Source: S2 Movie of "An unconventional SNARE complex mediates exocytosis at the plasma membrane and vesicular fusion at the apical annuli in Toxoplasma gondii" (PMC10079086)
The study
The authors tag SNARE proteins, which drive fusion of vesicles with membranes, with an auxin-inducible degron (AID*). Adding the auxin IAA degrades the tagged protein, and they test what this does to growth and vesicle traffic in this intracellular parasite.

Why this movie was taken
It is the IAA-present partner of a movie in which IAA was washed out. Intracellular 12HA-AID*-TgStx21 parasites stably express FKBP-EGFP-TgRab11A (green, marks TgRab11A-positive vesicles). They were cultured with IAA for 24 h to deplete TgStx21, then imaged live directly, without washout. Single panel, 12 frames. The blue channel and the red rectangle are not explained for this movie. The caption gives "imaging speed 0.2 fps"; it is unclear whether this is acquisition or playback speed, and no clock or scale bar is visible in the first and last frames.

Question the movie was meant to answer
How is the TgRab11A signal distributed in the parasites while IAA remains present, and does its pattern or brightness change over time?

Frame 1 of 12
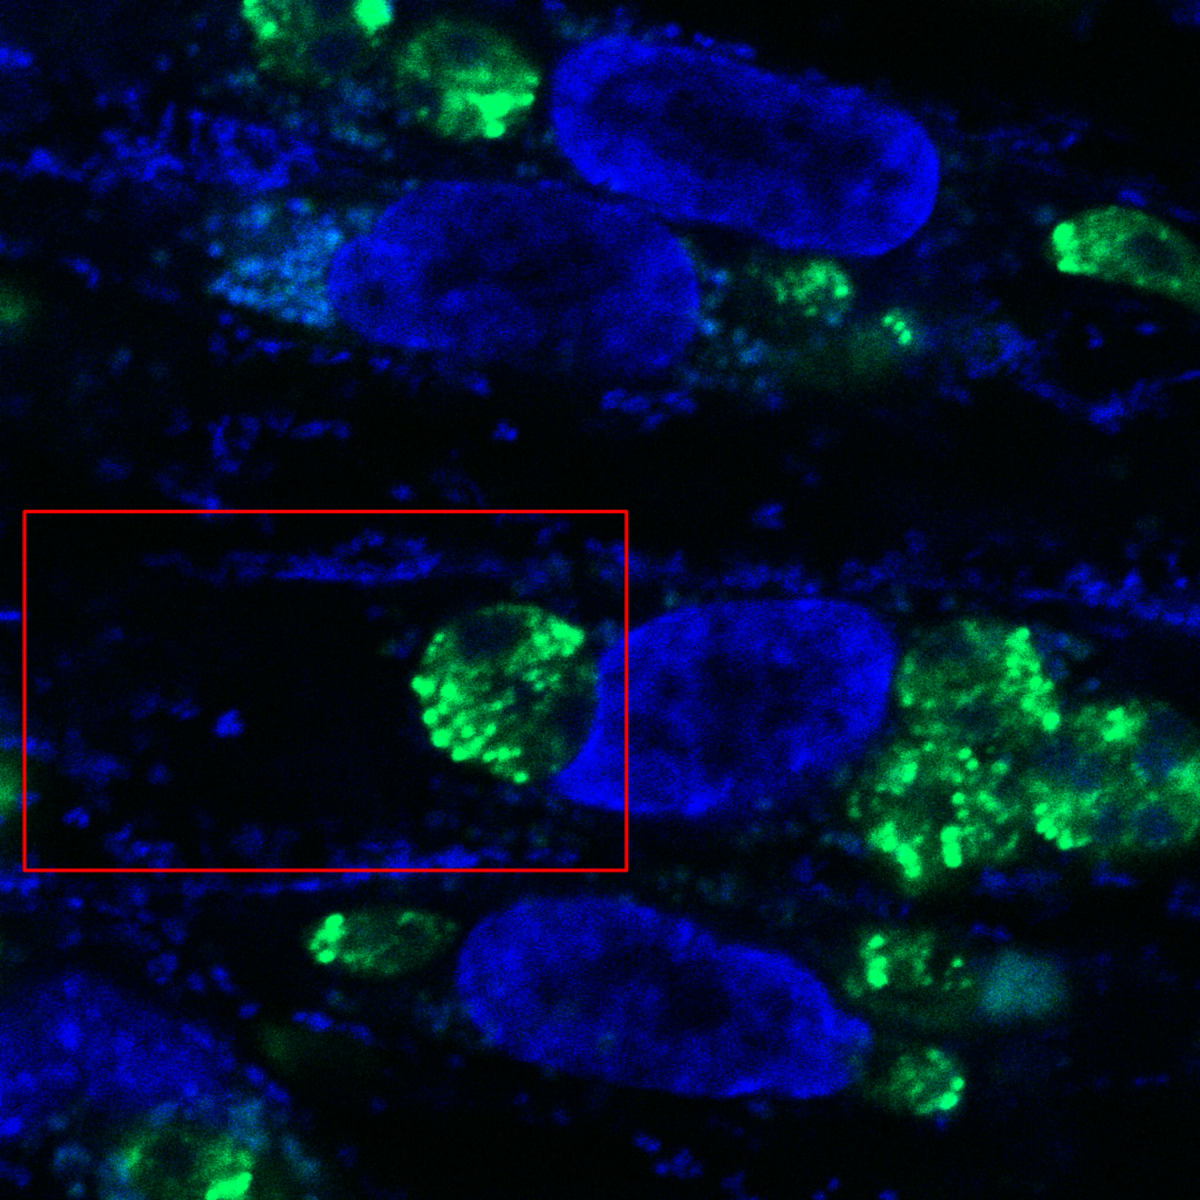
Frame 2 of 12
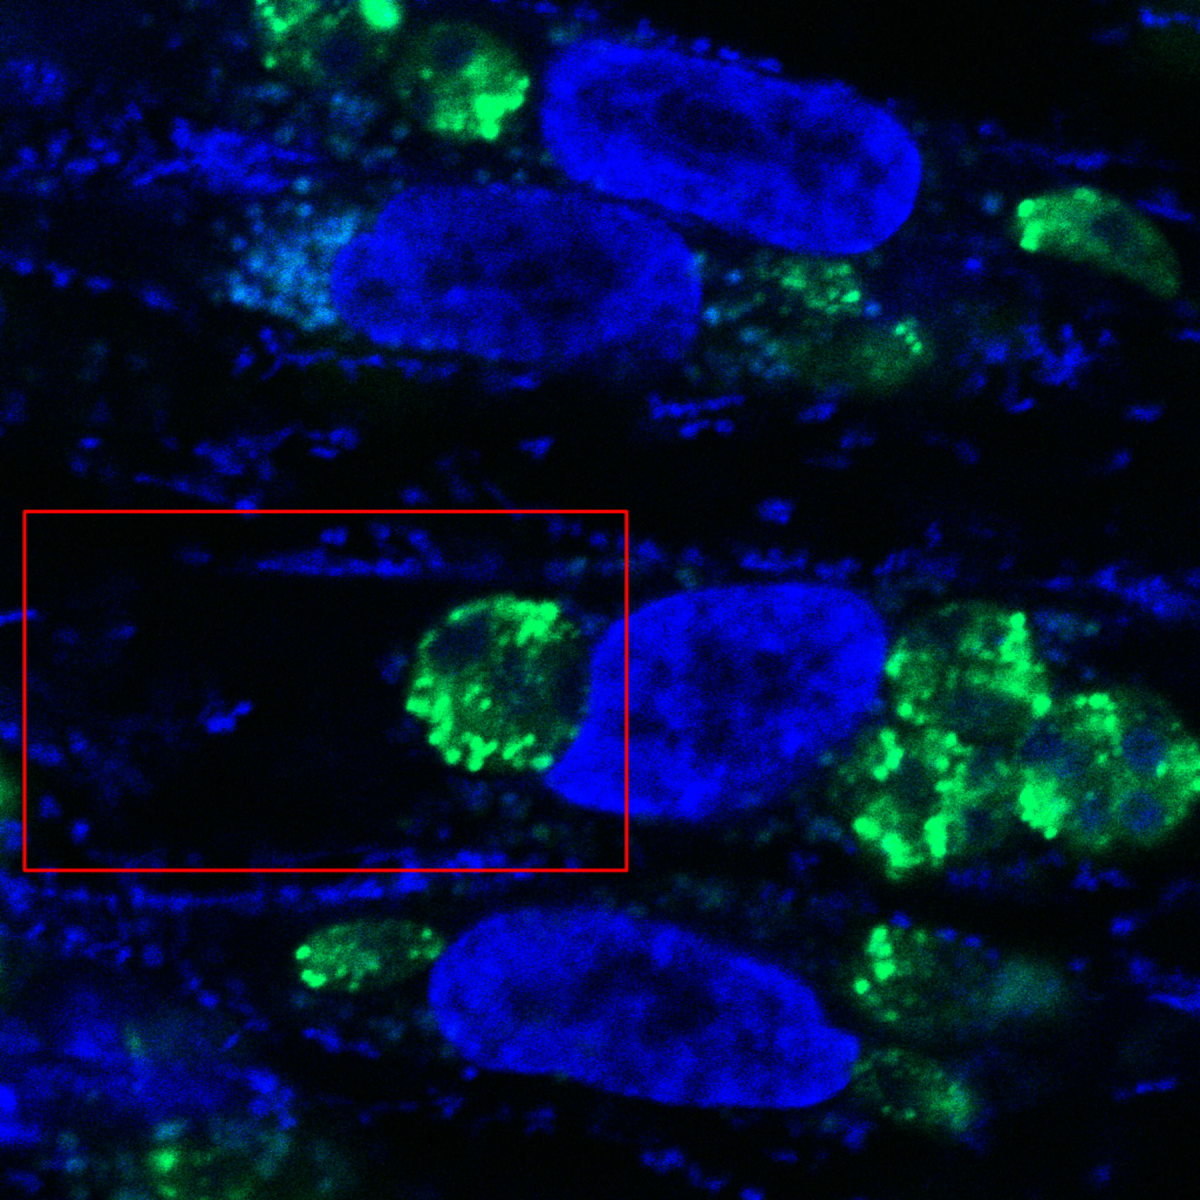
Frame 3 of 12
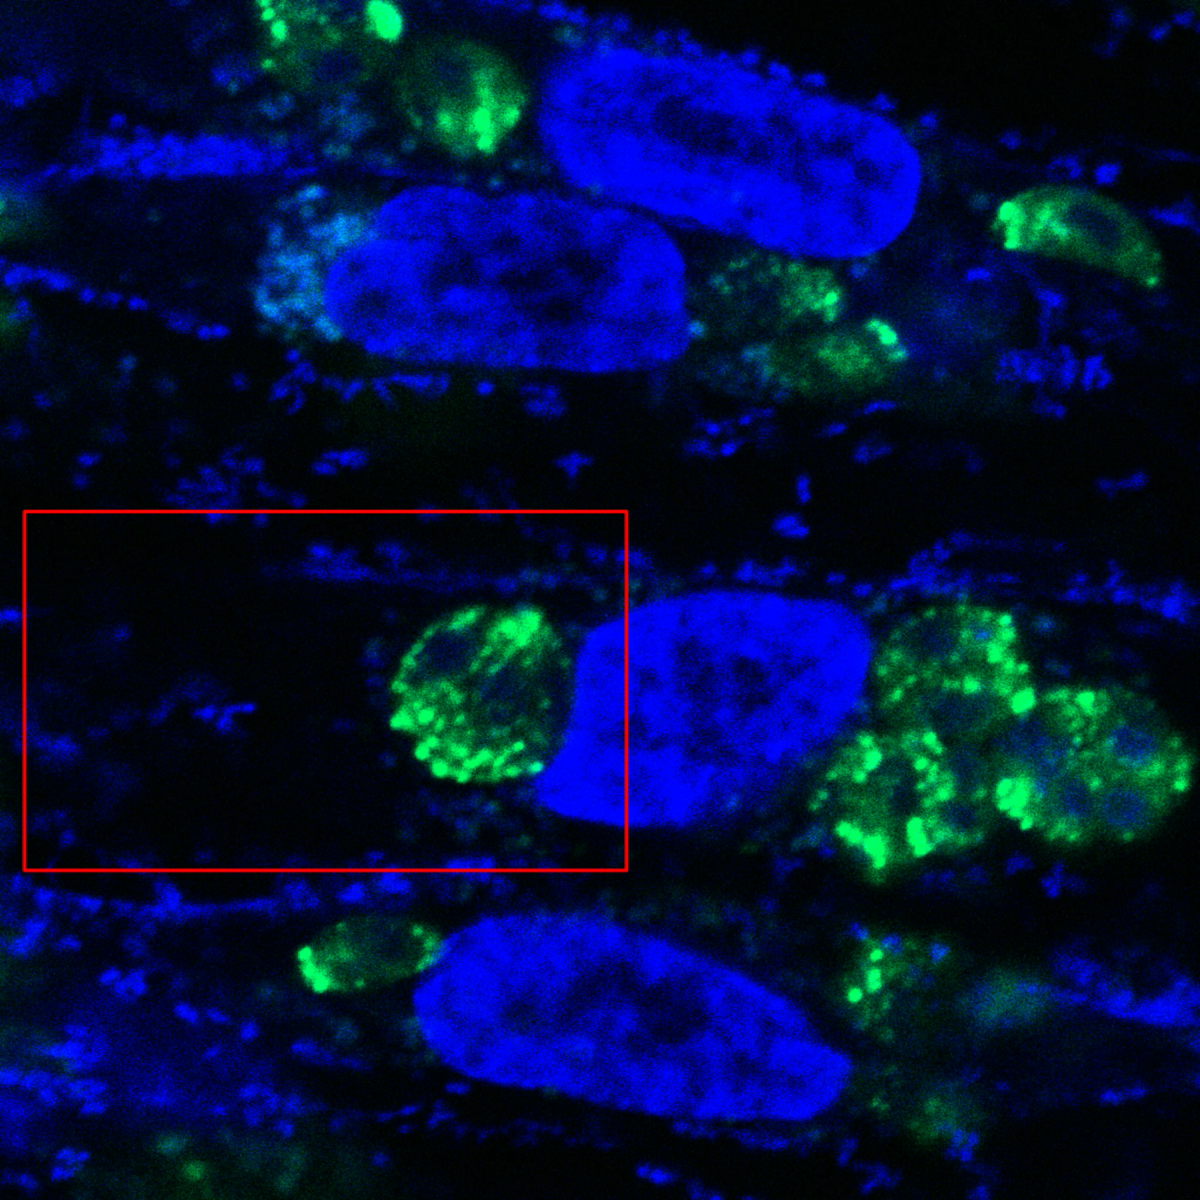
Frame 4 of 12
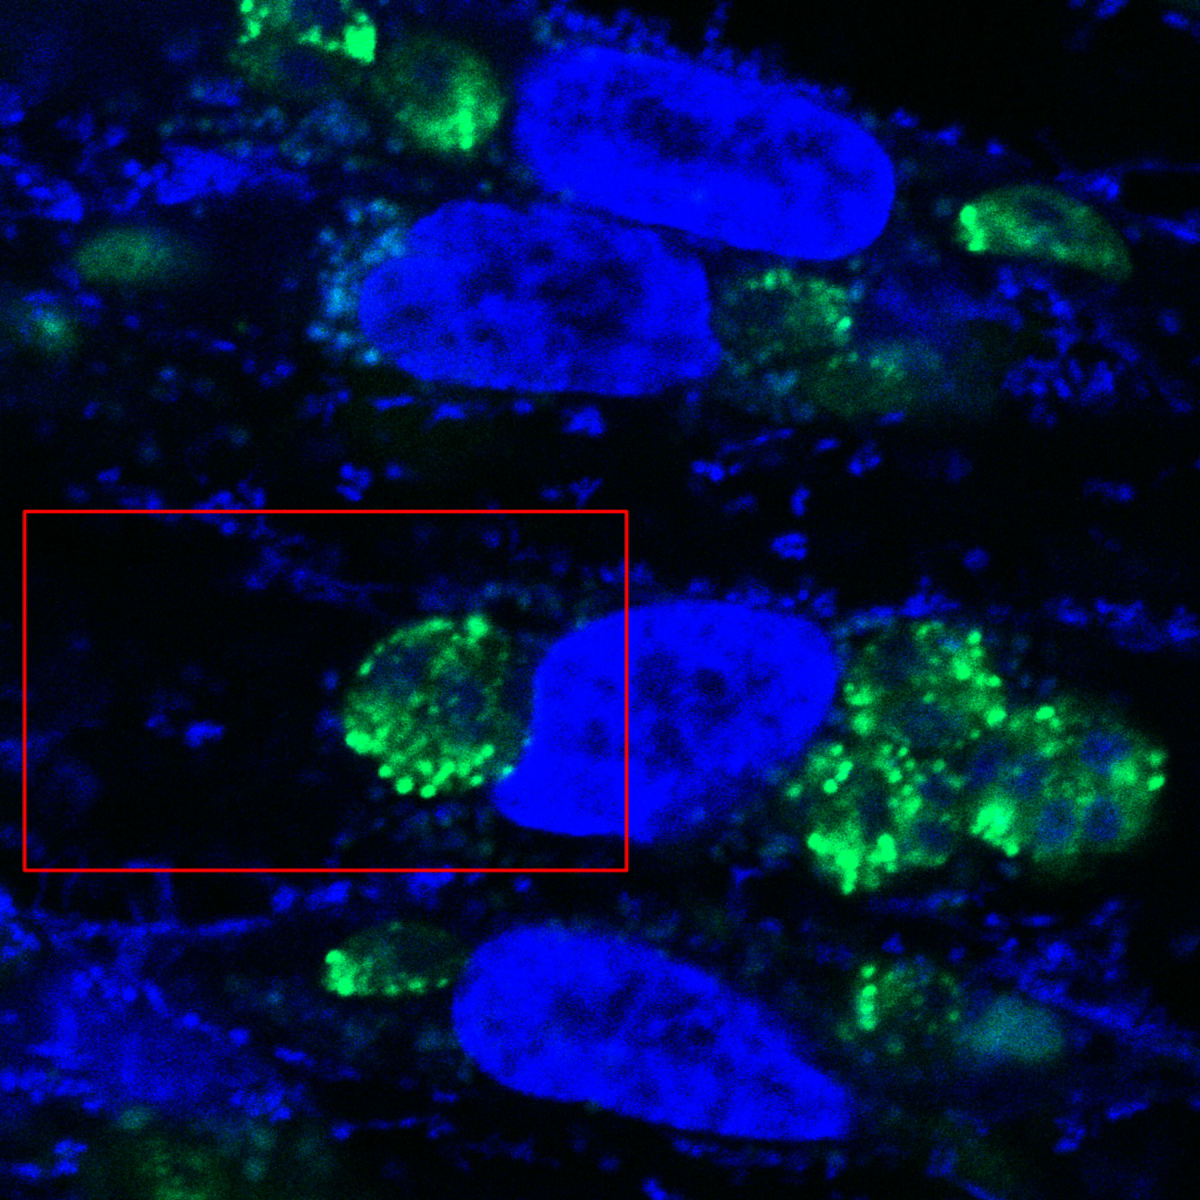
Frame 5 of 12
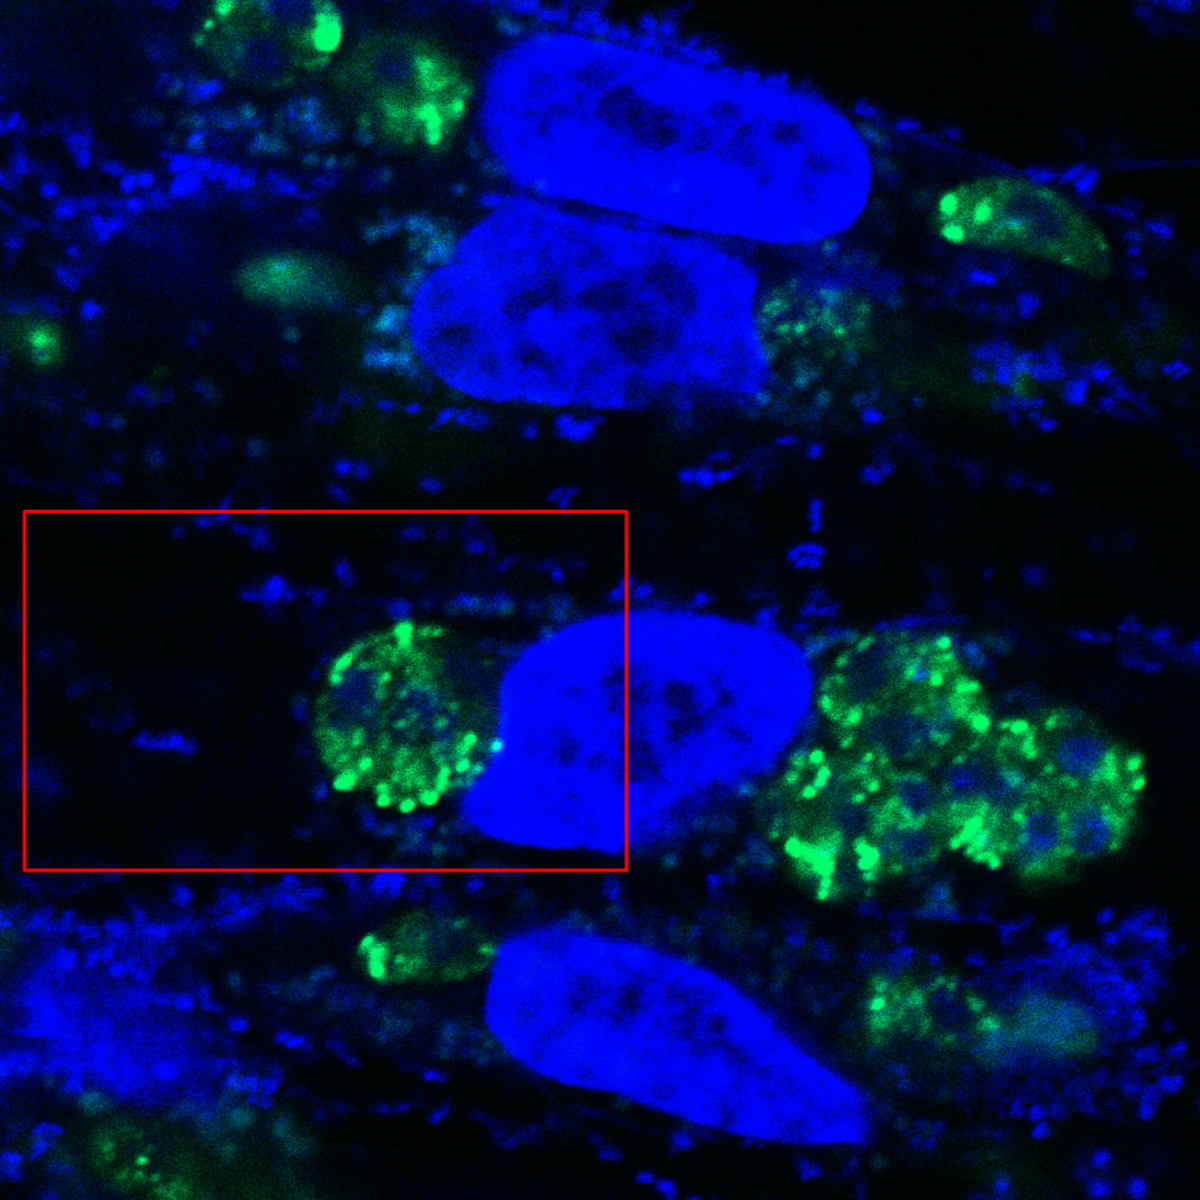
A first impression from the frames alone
Two TgRab11A domains in one vacuole behave differently under IAA: the arc lasts, the cap fades. Seen: both domains rotate with the vacuole, so they are anchored in the parasites. The cap then dims by more than half over frames 8-11 and stays faint, while the arc remains bright, broken into puncta. Inference: TgRab11A clusters may be of two kinds, for example vesicles held at one pole versus a recycling or post-Golgi pool that can still discharge without TgStx21, or they may belong to parasites with different amounts of remaining TgStx21. Against this, the cap may simply have left the optical section.

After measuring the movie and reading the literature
Cap fades in one vacuole; focal shift likely
In one rotating vacuole of Toxoplasma parasites lacking a fusion protein, one bright vesicle cluster fades late while the other stays bright; the likeliest cause, unproved without depth images, is that it turned out of the thin focal plane.

The test that would settle this, a z-stack of the vacuole, does not exist in the files. What follows ranks explanations; it does not prove one.

When TgStx21 is removed, TgRab11A vesicles congest at the apical pole. The paper places them on the apical annuli and shows vacuoles in which several parasites carry such clusters. A bright arc and an opposite cap are what several congested apical poles would look like in one section. That identity is inferred, because the movie has no pole marker.

The observation holds in this one vacuole. It turns about 75-80° by frame 8 and partly back, carrying both domains. From frame 8 to 11 the cap's 95th percentile falls from 233 to 105 while the arc stays near 245-250. A separate sector analysis agrees: cap sectors 0.50 and 0.59 of their start, brightest arc sectors 0.98 and 1.01. The arc is near saturation, which exaggerates the contrast.

The cause is less clear. The washout movie shows real dispersal: puncta vanish and the cytosol looks brighter. Among sectors that lost over 35% of their bright signal, the median rose in 5 of 8 after washout, was flat in 2 and fell in 1. Under IAA it fell in 4 of 4, two of them the cap. This favours signal leaving the plane over discharge, but the ranges overlap. Cap pattern matching falls to 0.37-0.49 in the last two intervals even when aligned on itself, against 0.74-0.87 for the arc. The right-hand nucleus weakens with the cap (rho 0.79, seven frames), and the cap had dipped and recovered earlier.

Some results go against a tilt. Two nuclei stay in view. The brightness-independent outline is no smaller than when the cap was bright at the start, so I withdraw my outline argument. The low cap correlations at frames 4-6 were mostly misalignment. One sector beside the cap brightens, which could mean movement within the vacuole.

I put partial loss from the section at about 65%. Vesicle movement, a second pool, and unequal TgStx21 share most of the rest and remain untested. Different TgRab11A locations are already known in parasites with intact TgStx21 (PMC7255593), and the same SNAREs were independently placed at the annuli (PMC10857790).

The paper prints this vacuole in Fig 4E, where the weakening cap is visible but not discussed. What is left as new is one uneven fade in one vacuole, most simply an effect of sectioning.

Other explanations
1. Vesicles dispersing or moving out of the cap within the same parasite (about 13%). For: local pattern change; TgRab11A vesicles are known to move along the cortex and between poles. Against: no gain in cap-sector median (73 to 48). One neighbouring sector (180-240°) does rise by 15% in 95th percentile and 46% in median, which could be movement or residual misalignment; this counts for the rival.

2. Two pools, the cap discharging without TgStx21 (about 8%). For: timing like the washout movie. Against: falling median, though 1 of 8 washout sectors also fell, so not excluded.

3. Parasites with unequal residual TgStx21 (about 7%). No test possible: no HA signal.

4. Bleaching or display scaling (about 7% as main cause). Global 95th percentile falls 216 to 165; too small and not selective, but arc saturation exaggerates the contrast.

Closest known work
PMC10079086 (source; opened in passages, Fig 4, S1 and S4): nearest. Same clusters, same vacuole, treated as one kind of site; domain-specific loss not discussed.

PMC7255593 (opened in passages): TgRab11A vesicles move between poles and along the cortex, with Golgi, basal-pole and residual-body locations. Different TgRab11A locations are thus known; no TgStx21 depletion.

PMC10857790 (opened in passages): same SNAREs at the apical annuli (TgNPSN = TgStx21); cites the TgRab11A accumulation; no live TgRab11A imaging in the passages read.

Left as new: only the uneven loss of two clusters in one vacuole under IAA, whose cause is untested. Six searches found no report of it.

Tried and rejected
- Outline shrinkage: withdrawn; it used a green threshold, and the half-max edge does not discriminate.
- Cap correlation under arc alignment: replaced by self-alignment, which weakens it at frames 4-6 and keeps it at frames 10-12.
- 'Real discharge always raises diffuse signal': rejected. Whole-vacuole medians rise late (frames 8-12) in 3 of 4 washout tracks, not the fourth; two of those three had fallen earlier and end below their frame-1 value.
- Unmasked cap windows replaced by in-mask values.
- Global bleaching as sole cause.
- Nuclei in early frames: blue staining still rising and green bleeds into blue.
- 2D registration in a check failed on a software error; redone in a check.
- Three vacuoles could not be followed in a check (two main, one washout).

